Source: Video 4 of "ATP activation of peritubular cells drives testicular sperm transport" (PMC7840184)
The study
The authors study mouse testicular peritubular cells, the smooth muscle-like cells that form a single flat layer around each seminiferous tubule, and test how these cells and the tubule respond to extracellular ATP, in culture, in isolated tissue and in living mice.

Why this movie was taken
It belongs to the whole-mount experiments on intact isolated tubules. One tubule from an adult mouse (strain not stated for this movie) lies on a perforated membrane, held by gentle suction through small holes, in saline. ATP (100 µM, 10 s) is applied focally from a perfusion pencil, probably the object at the left edge; the stimulated zone was mapped beforehand with a dye, fast green. Brightfield, grey scale, no fluorescent marker. The field includes cycle stages II and III; stages were judged by sperm content in the lumen, with group II having the most. Single panel; the last frame is a closer view than the first. The methods give 1 image per second; a label reads replay speed 13x. No clock is printed. Scale bar 250 µm in both views.

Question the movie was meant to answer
Does brief local ATP affect the tubule or the contents of its lumen, and if so, where, when and in what way?

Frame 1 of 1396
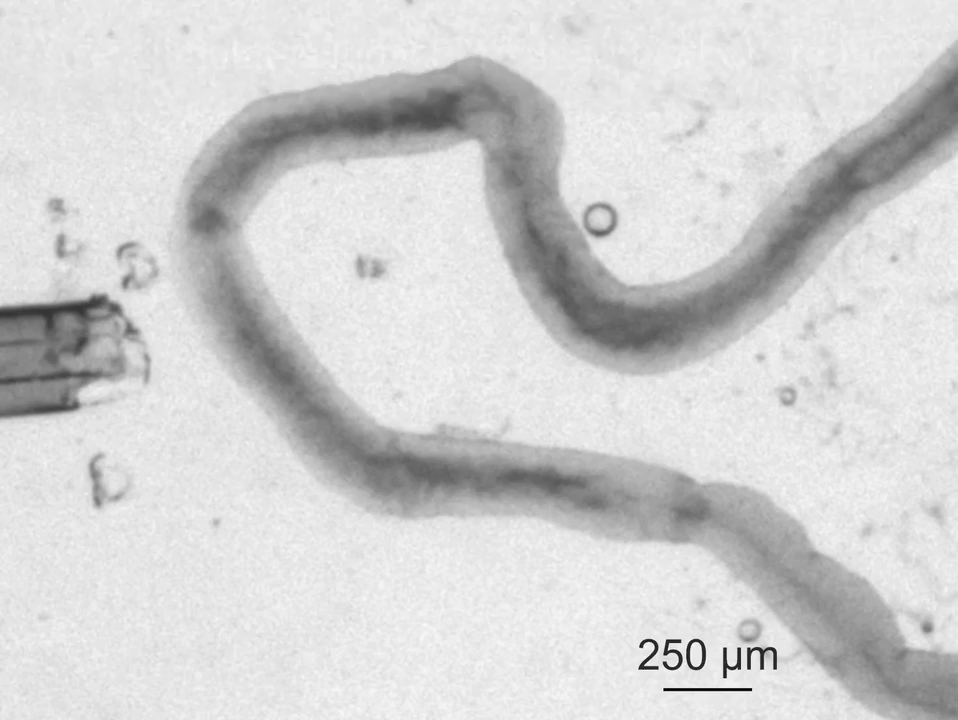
An intact seminiferous tubule, a little over 200 µm across, lies here before any visible response. Its thick, paler rim is mostly seminiferous epithelium: Sertoli cells supporting successive generations of germ cells. Around this lies a single flat layer of peritubular cells, too thin to resolve here. The dark core is where elongated spermatids and released sperm, with their condensed nuclei, block the most light.

Newly released sperm cannot yet swim effectively, so they depend on fluid secreted by Sertoli cells and, probably, on squeezing by the peritubular cells to reach the rete testis. In other smooth muscle-like cells, ATP acts on P2 receptors to raise cytosolic calcium and activate actomyosin. The experiment asks whether a brief local ATP pulse makes this wall contract and shifts the luminal contents, and whether the effect stays near the perfusion pencil or depends on cycle stage.

The core is dense along the upper loop and the limb facing the pencil, probably the sperm-rich group II, but it is not continuous: it fades at the sharp upper bend and again just below a compact dark mass at the loop's apex. Farther along the lower limb it breaks up, leaving a pale stretch and an isolated clump before a much paler segment, plausibly group III. The clump sits at a slight narrowing, but a single frame cannot tell active constriction from a bend, nor show whether the contents are moving.

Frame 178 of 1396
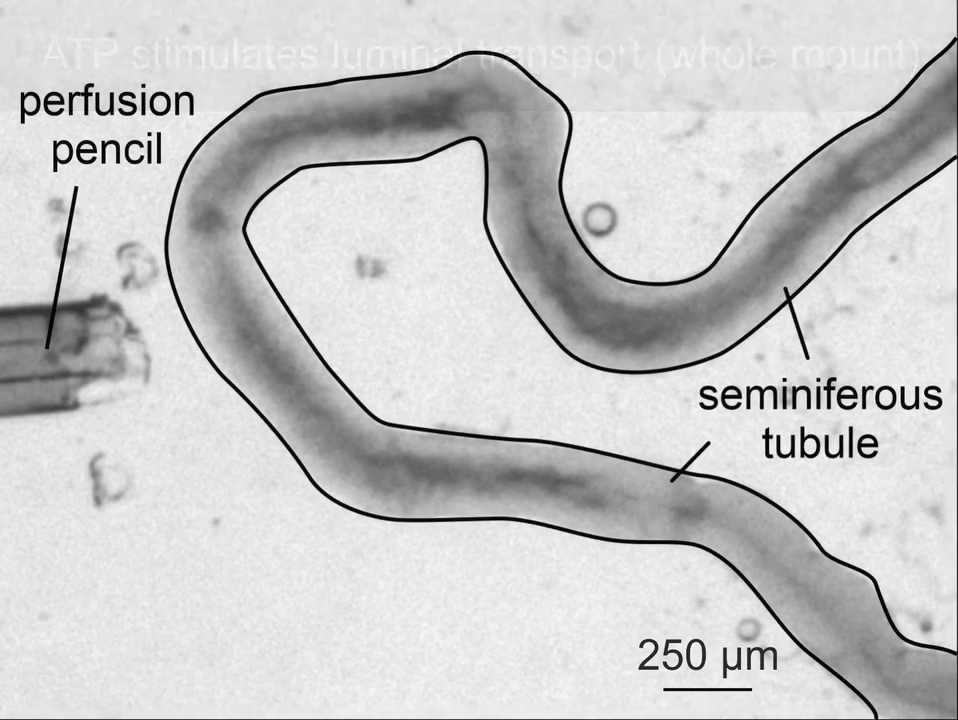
The tubule's wall and sperm-rich core are being shown as a still during the titles: even the fine grain of the tissue and saline repeats, so contour, width, dense stretches, gaps and the isolated clump cannot have changed. Labels added here confirm that the object facing the loop is the perfusion pencil, and the drawn outline marks the tubule border, not a change in the wall.

This gives a reference for position, but says nothing about whether the peritubular cells are at rest; in other work isolated tubules often show small spontaneous contractions. The narrowing by the clump therefore remains unexplained. If ATP drives the wall, the test will be whether the border indents and the dark luminal contents shift along the tubule, first in the loop nearest the pencil.

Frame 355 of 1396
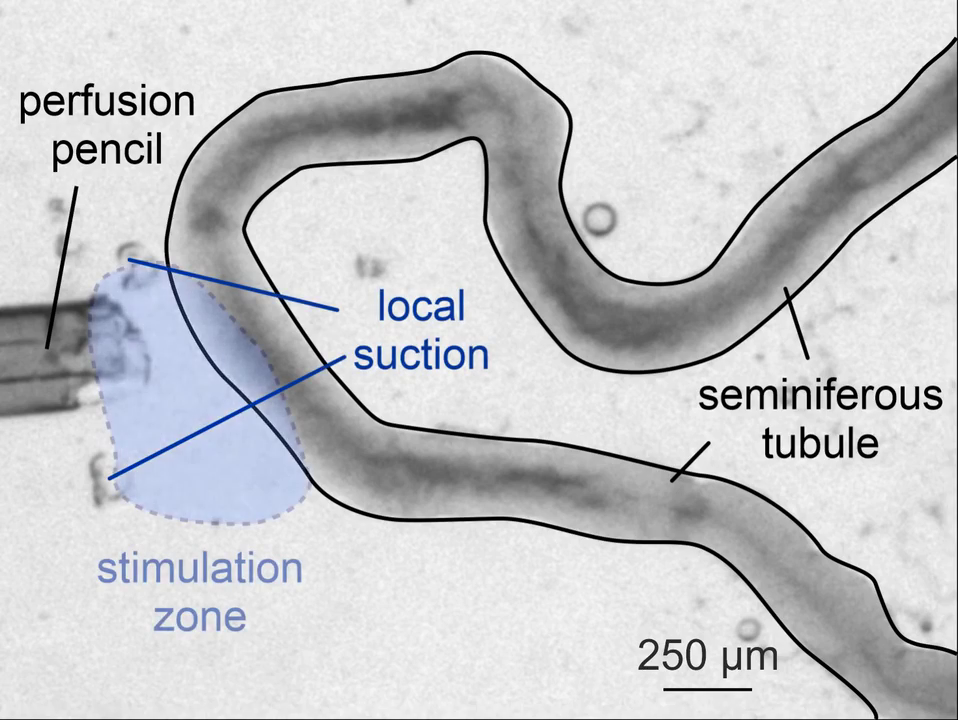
The tubule is still shown as the same held image, so its unchanged wall and core, including the isolated clump on the lower limb, are not evidence of rest. The shaded zone is a drawn map of where the perfusate reaches, not ATP arriving.

The map sharpens the prediction. ATP should directly reach roughly 0.7 mm of the limb between the loop's apex and the lower bend, mainly peritubular cells on the side facing the pencil. If only those cells contract, the wall should indent there first. Movement of the clump, about 1 mm beyond the zone, would instead suggest that luminal fluid is pushed along or that a signal passes between cells. ATP drifting outside the mapped zone would be an alternative. The marked suction sites lie beside the tubule, so they may also help confine the perfusate, though these frames cannot show that.

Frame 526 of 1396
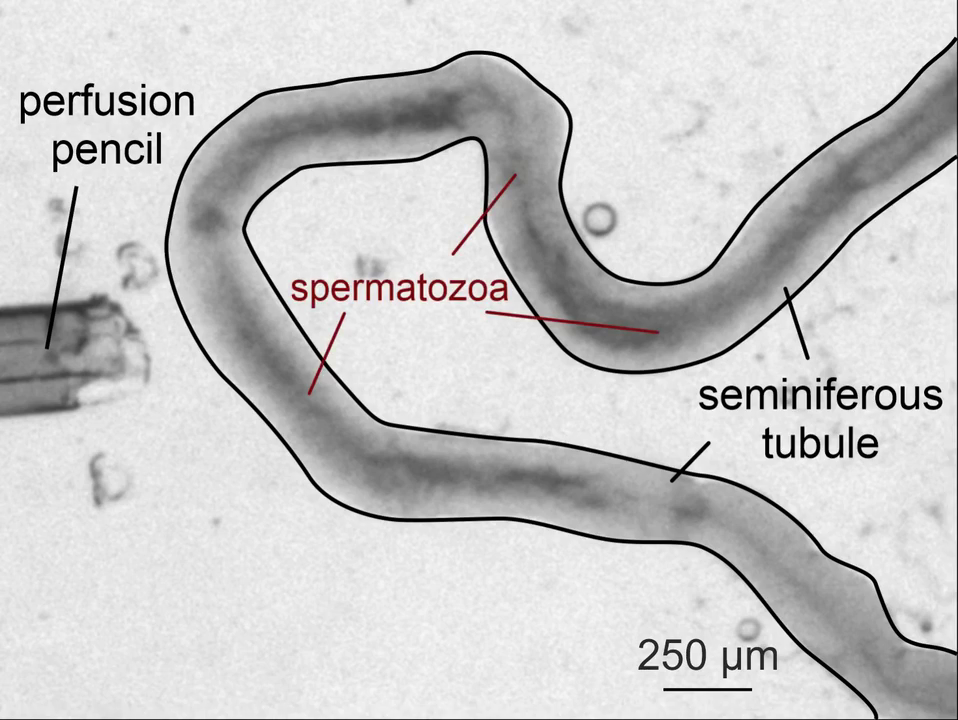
The tubule is still the same held image, with the same border, dense stretches, gaps and isolated clump. With the drawn zone removed, the limb facing the pencil can be seen as it is at rest or nearly so, but a still cannot show whether the peritubular cells are quiet.

The new labels identify the dark core as spermatozoa, both in the limb ATP should reach and in parts more than 1 mm away along the tubule. The sperm can therefore act as natural tracers: a contracting wall should push them along the lumen, with the distant stretches showing how far the effect travels. Brightfield cannot separate free sperm from elongated spermatids still anchored in Sertoli cells. Only free cells should travel with the fluid, while anchored ones should shift with the epithelium and return when it relaxes.

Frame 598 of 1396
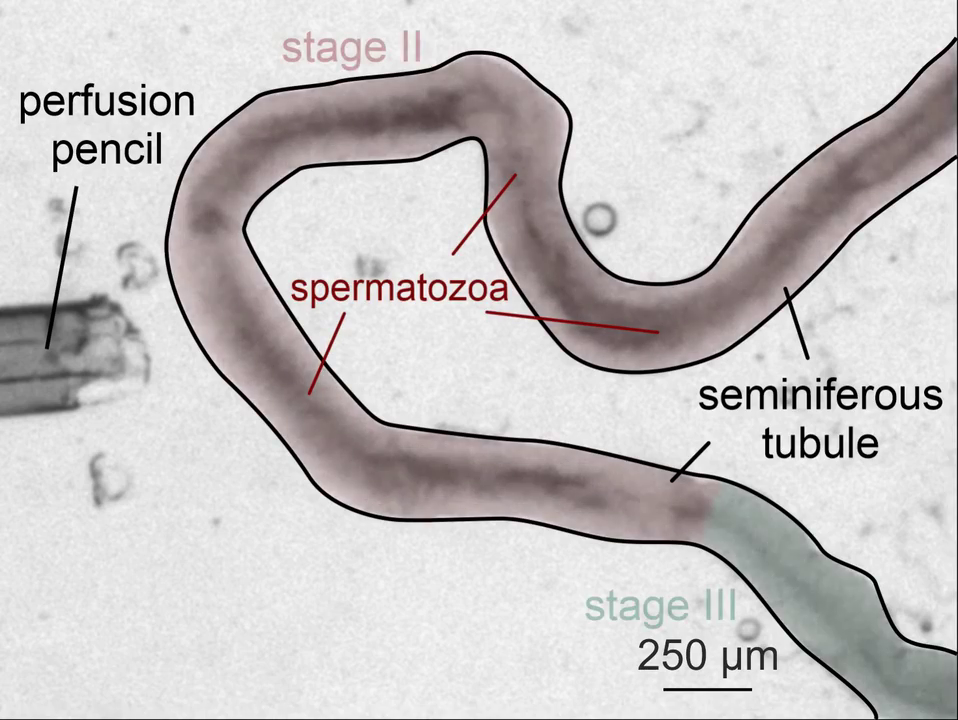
The tubule is mapped here by cycle stage, on the same held image of its border, sperm-rich core and isolated clump. Group II runs through the loop and both limbs up to the clump, and the paler segment beyond is group III, as suspected.

In mice, neighbouring stretches usually pass through the cycle in sequence, and sperm are released at about stage VIII. The change from dense to sparse core therefore probably marks where mature sperm have already been shed and carried away. Since stage was judged from sperm content, the paler core is not independent proof.

The mapped ATP zone lies wholly within group II. A weaker response in group III could thus reflect distance from ATP rather than less sensitive peritubular cells. The lumen should be continuous across the boundary, so the clump is well placed to show whether contents pushed from group II enter group III.

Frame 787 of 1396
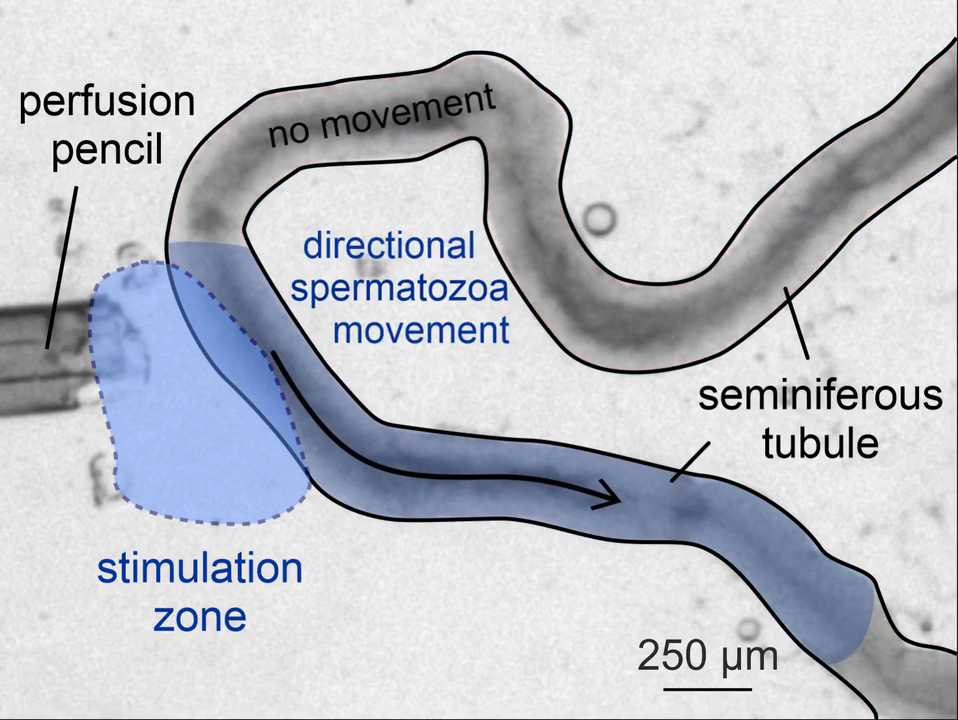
The tubule is still a held image, so its unchanged border, core and clump are not a result. The new arrow and shading show the authors' reading of what follows, not motion seen here. They have sperm travelling from the ATP zone down the lower limb, across the stage boundary into group III, while the upper loop stays still.

If that holds, the outcome is not set by stage alone, because the still and moving stretches both include group II. The shaded path runs well over 1 mm past the zone, so many of the moving sperm would lie beyond direct ATP contact, carried by displaced fluid or by contraction spreading along the wall.

Squeezing one spot should push fluid both ways. One-way flow would need a bias, perhaps denser contents resisting flow toward the loop, or a contraction that travels. The clump should move deeper into group III while the upper core stays put.

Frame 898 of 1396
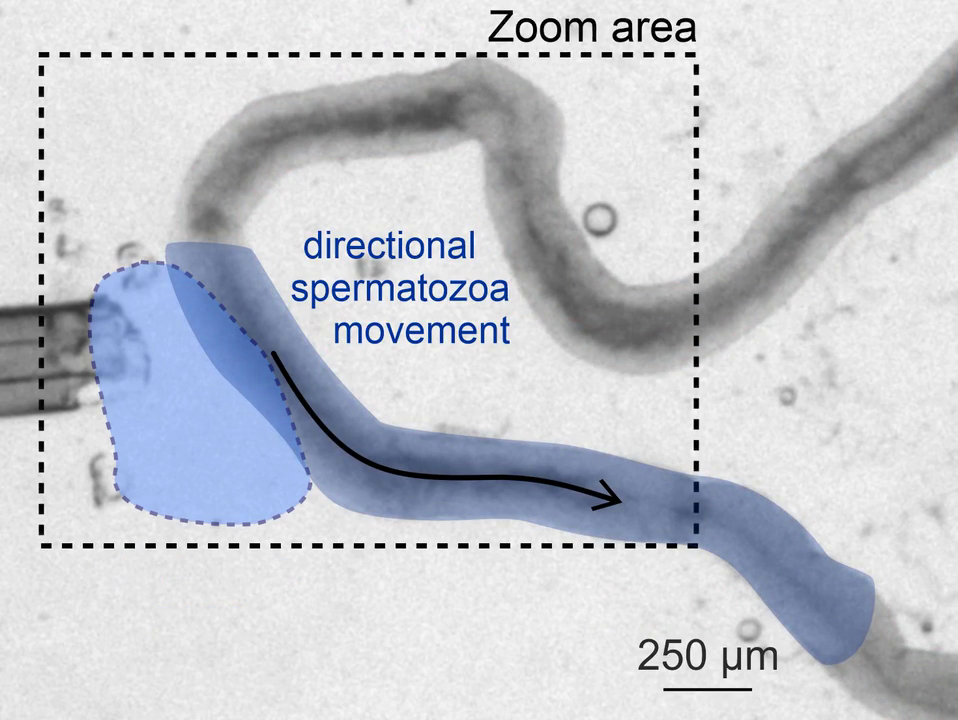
The tubule is still shown as a still, so its unchanged width and sperm-rich core leave peritubular contraction untested. With the drawn outline gone, the visible wall near the loop's apex lies slightly inside the shaded path, so any indentation should be judged from the tissue edge, not the drawing.

The boxed zoom area takes in the ATP zone, the upper loop said to stay still and most of the lower limb. That makes the upper loop an internal control: if the whole tubule is dragged or tugged by the perfusion stream, core and wall should shift together, whereas contraction should move luminal sperm relative to the wall.

The isolated clump lies at the edge of the box, and most of the group III stretch lies outside it. As a tracer the clump is therefore less useful than I suggested, since movement into group III would carry it out of the closer view.

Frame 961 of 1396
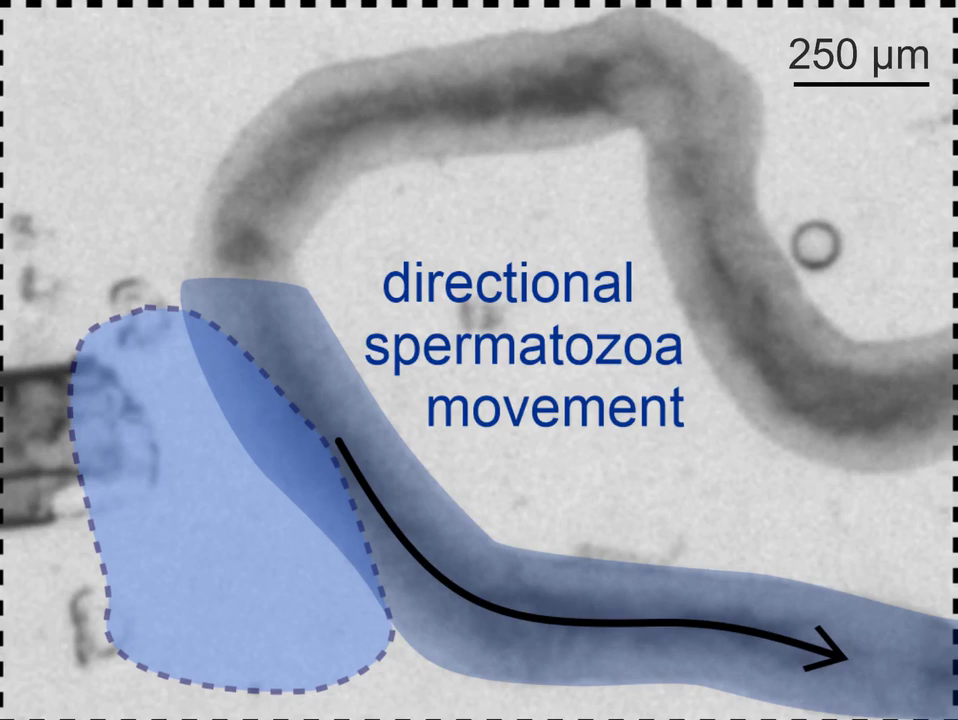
The tubule is now shown closer, still as a held image: it has the same bends and the same pattern of dense and pale stretches, including the isolated clump now at the edge of the view. Peritubular contraction and sperm transport remain untested.

The closer view makes the gaps in the core clearer. The compact dark mass near the loop's apex sits just beyond the upstream end of the shaded path, and the core fades at the sharp upper bend. The sperm therefore do not form an unbroken plug that could block flow toward the loop, although the mass and the bend could each add resistance.

The apical mass is a useful landmark: if ATP-driven squeezing pushes fluid both ways, loose sperm there should move deeper into the loop. If they stay put while sperm in the lower limb advance, the transport is biased one way, unless those apical cells are still anchored in the epithelium.

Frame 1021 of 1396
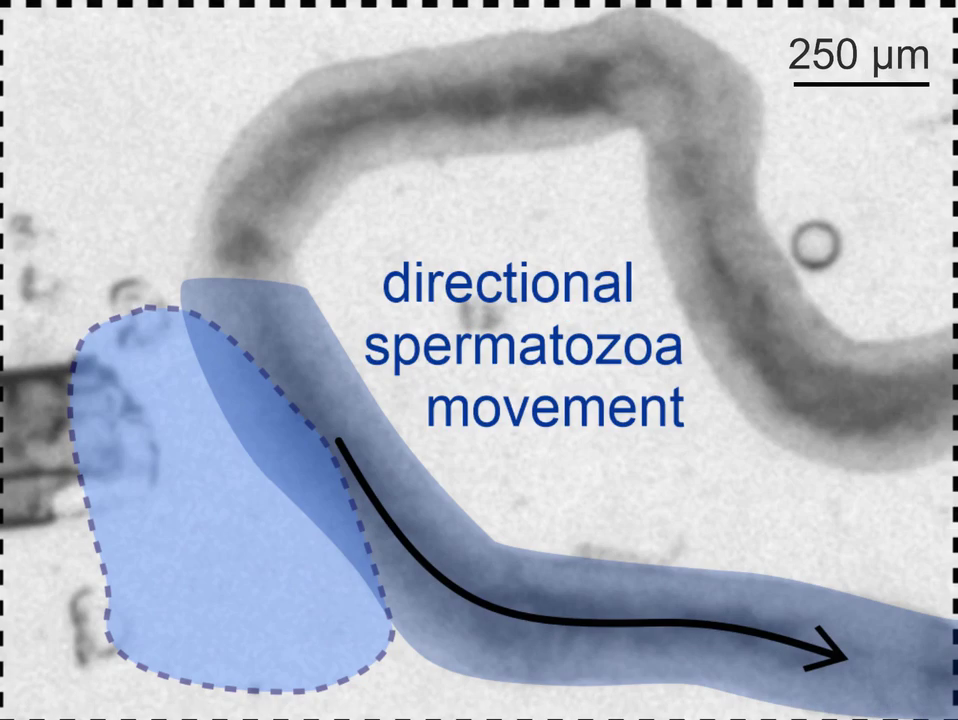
The tubule is still a held image, so it tells nothing about peritubular tone or sperm movement. Its wall and its sperm, in the upper loop, in the compact mass near the apex and along the lower limb, keep their positions. The whole field brightens in one step, empty saline as well as tissue, while the fine grain stays the same; this is a display change, so the paler core does not mean sperm have left.

The real baseline, with peritubular cells and sperm free to move, has therefore not yet been seen. In other smooth muscle-like cells, force follows the rise in calcium within seconds, so at about 1 image per second the onset of a response should be resolvable once playback starts. No ATP application is marked yet, so this stillness says nothing about ATP sensitivity.

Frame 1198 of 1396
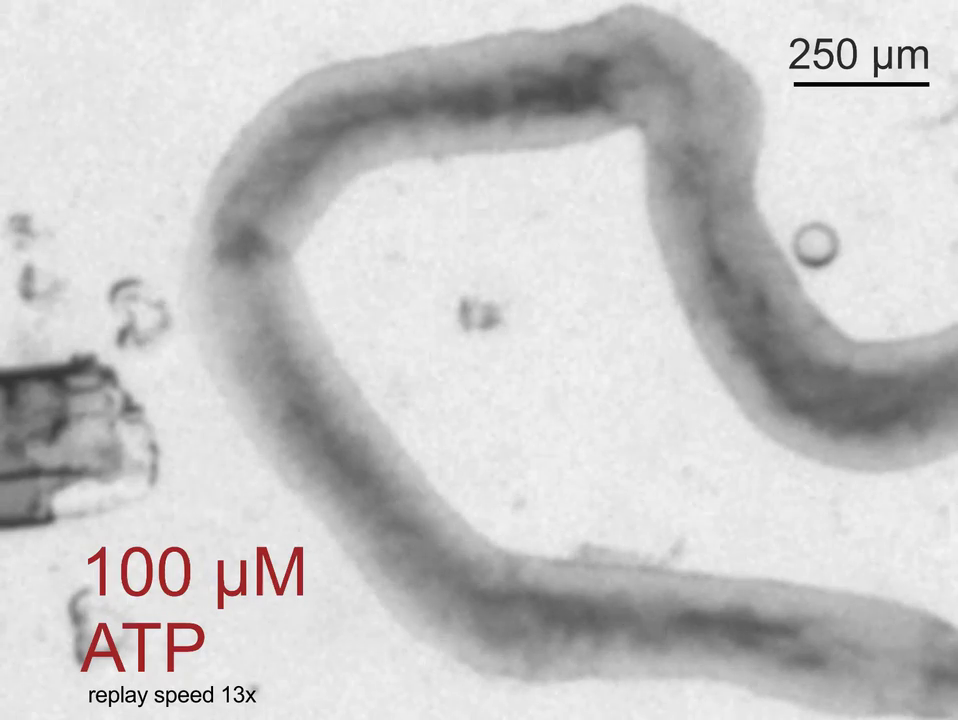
The tubule is now being given ATP, but its wall has not visibly contracted. The replay label and the loss of the drawings show that this is live playback, so the stretch just before the ATP label is the usable baseline.

During that baseline the peritubular cells of the exposed limb hold its width to within about 1 µm. Slight changes in outline and grain are too small to separate from noise, so very weak spontaneous contractions remain possible. Sperm stay in place in the upper loop, the apical mass and the streaked core of the lower limb, so there is no obvious bulk flow for ATP merely to speed up.

Early in a 10 s pulse, a lag is plausible: ATP must reach the wall, bind P2 receptors, raise calcium and probably engage myosin. The pale gap between the apical mass and the limb's core is now a useful landmark: contraction driving sperm away from the loop should widen it.

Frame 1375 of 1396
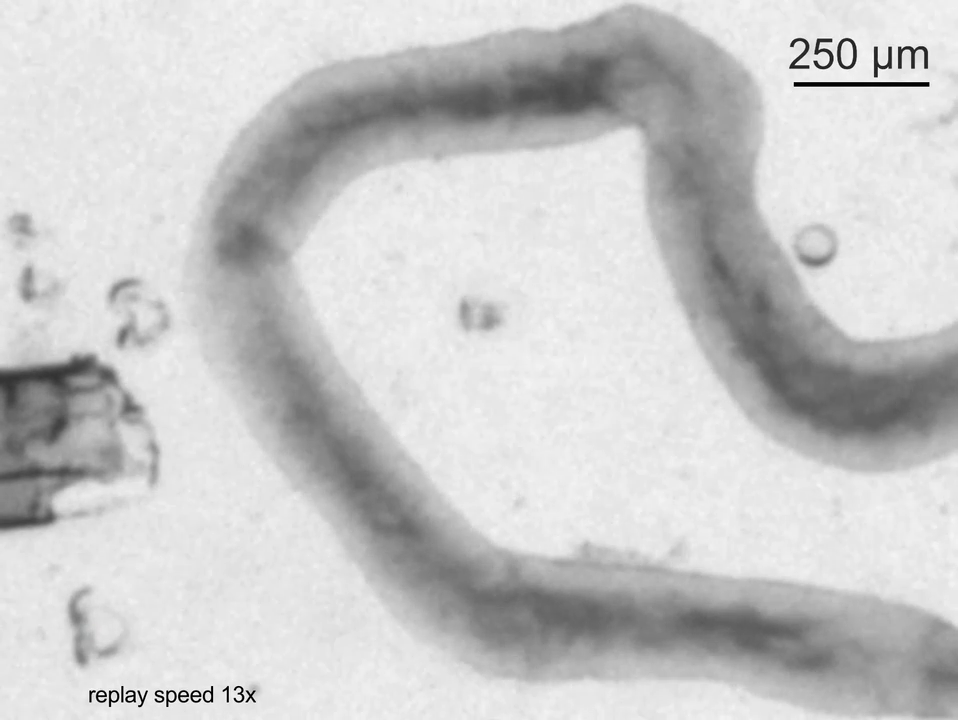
The peritubular cells of the exposed limb contract, and luminal sperm are pushed away from the ATP zone. The limb starts to narrow about a third of the way through the labelled pulse and narrows most shortly after it ends, losing about 20 µm, or 9% of its width. Nearly all of this is inward movement of the wall facing the pencil, the side ATP should reach first; the upper loop keeps its width.

During the squeeze the core pales below the apex and the pale gap widens, while the core darkens toward and past the lower bend. Sperm patches in the limb, around the bend and up to about 0.8 mm beyond the zone shift 15-25 µm along the authors' arrow, the far ones later. The paler epithelium alongside moves much less, so this is transport within the lumen, not dragging of the tubule. The lower limb widens slightly, as displaced fluid would make it do. The apical mass and the isolated clump stay in place and the upper loop is tugged only a few micrometres, but the upstream end of the exposed core slips back toward the apex, so flow is biased rather than strictly one-way.

The contraction then relaxes slowly. By the end about half the narrowing remains, sperm in the limb and bend have mostly slid back, and more distant patches stay 7-9 µm ahead. P2 receptors and calcium are the probable trigger. A jet simply pressing on the wall should not peak after the pulse.

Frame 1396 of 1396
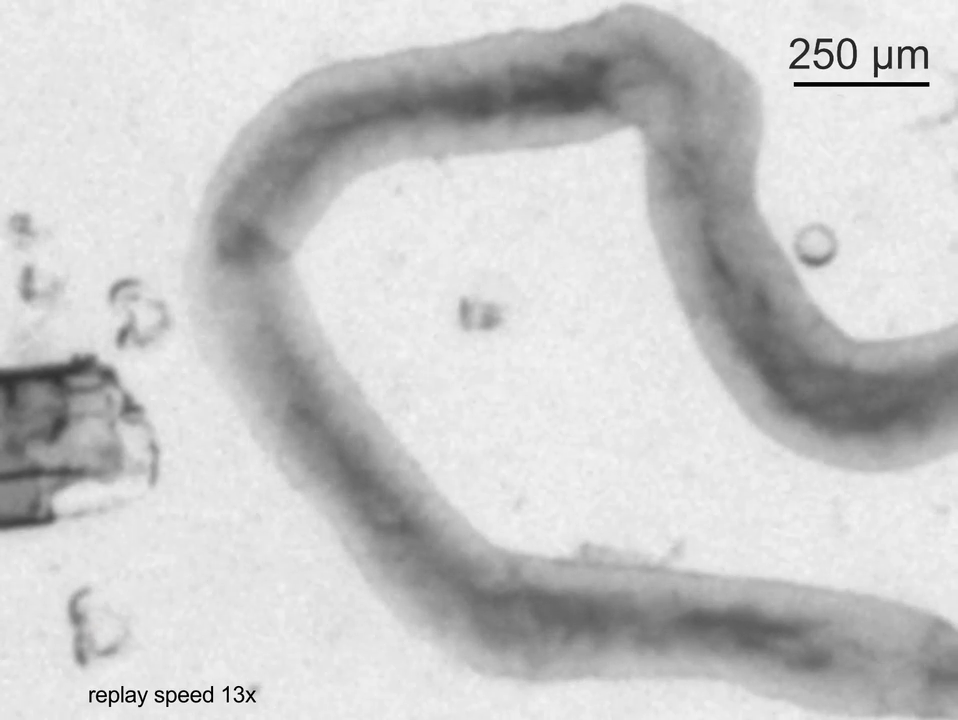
The tubule has nearly settled, but it is not fully relaxed: in these last frames, probably 5-10 s of real time, the peritubular cells hold the exposed limb at steady width, still about 10 µm or 5% narrower than before ATP. The sperm-rich core keeps its arrangement, and slight flicker is no larger than the noise.

Sperm in the exposed limb and around the lower bend now lie close to where they started, as expected if the epithelium and fluid spring back when the wall relaxes. Patches farther down the lower limb remain 7-9 µm ahead, so a small net advance survives, either of free sperm or because the limb has not yet reopened. The upper loop, apical mass and clump are in place, which supports a local response.

The movie fits brief ATP causing a transient contraction that moves luminal contents, but it cannot identify the receptor. Nor can it exclude a contraction triggered mechanically by the perfusion jet, since no saline-only pulse is shown. With one tubule and one pulse, it also cannot separate stage from distance to ATP.

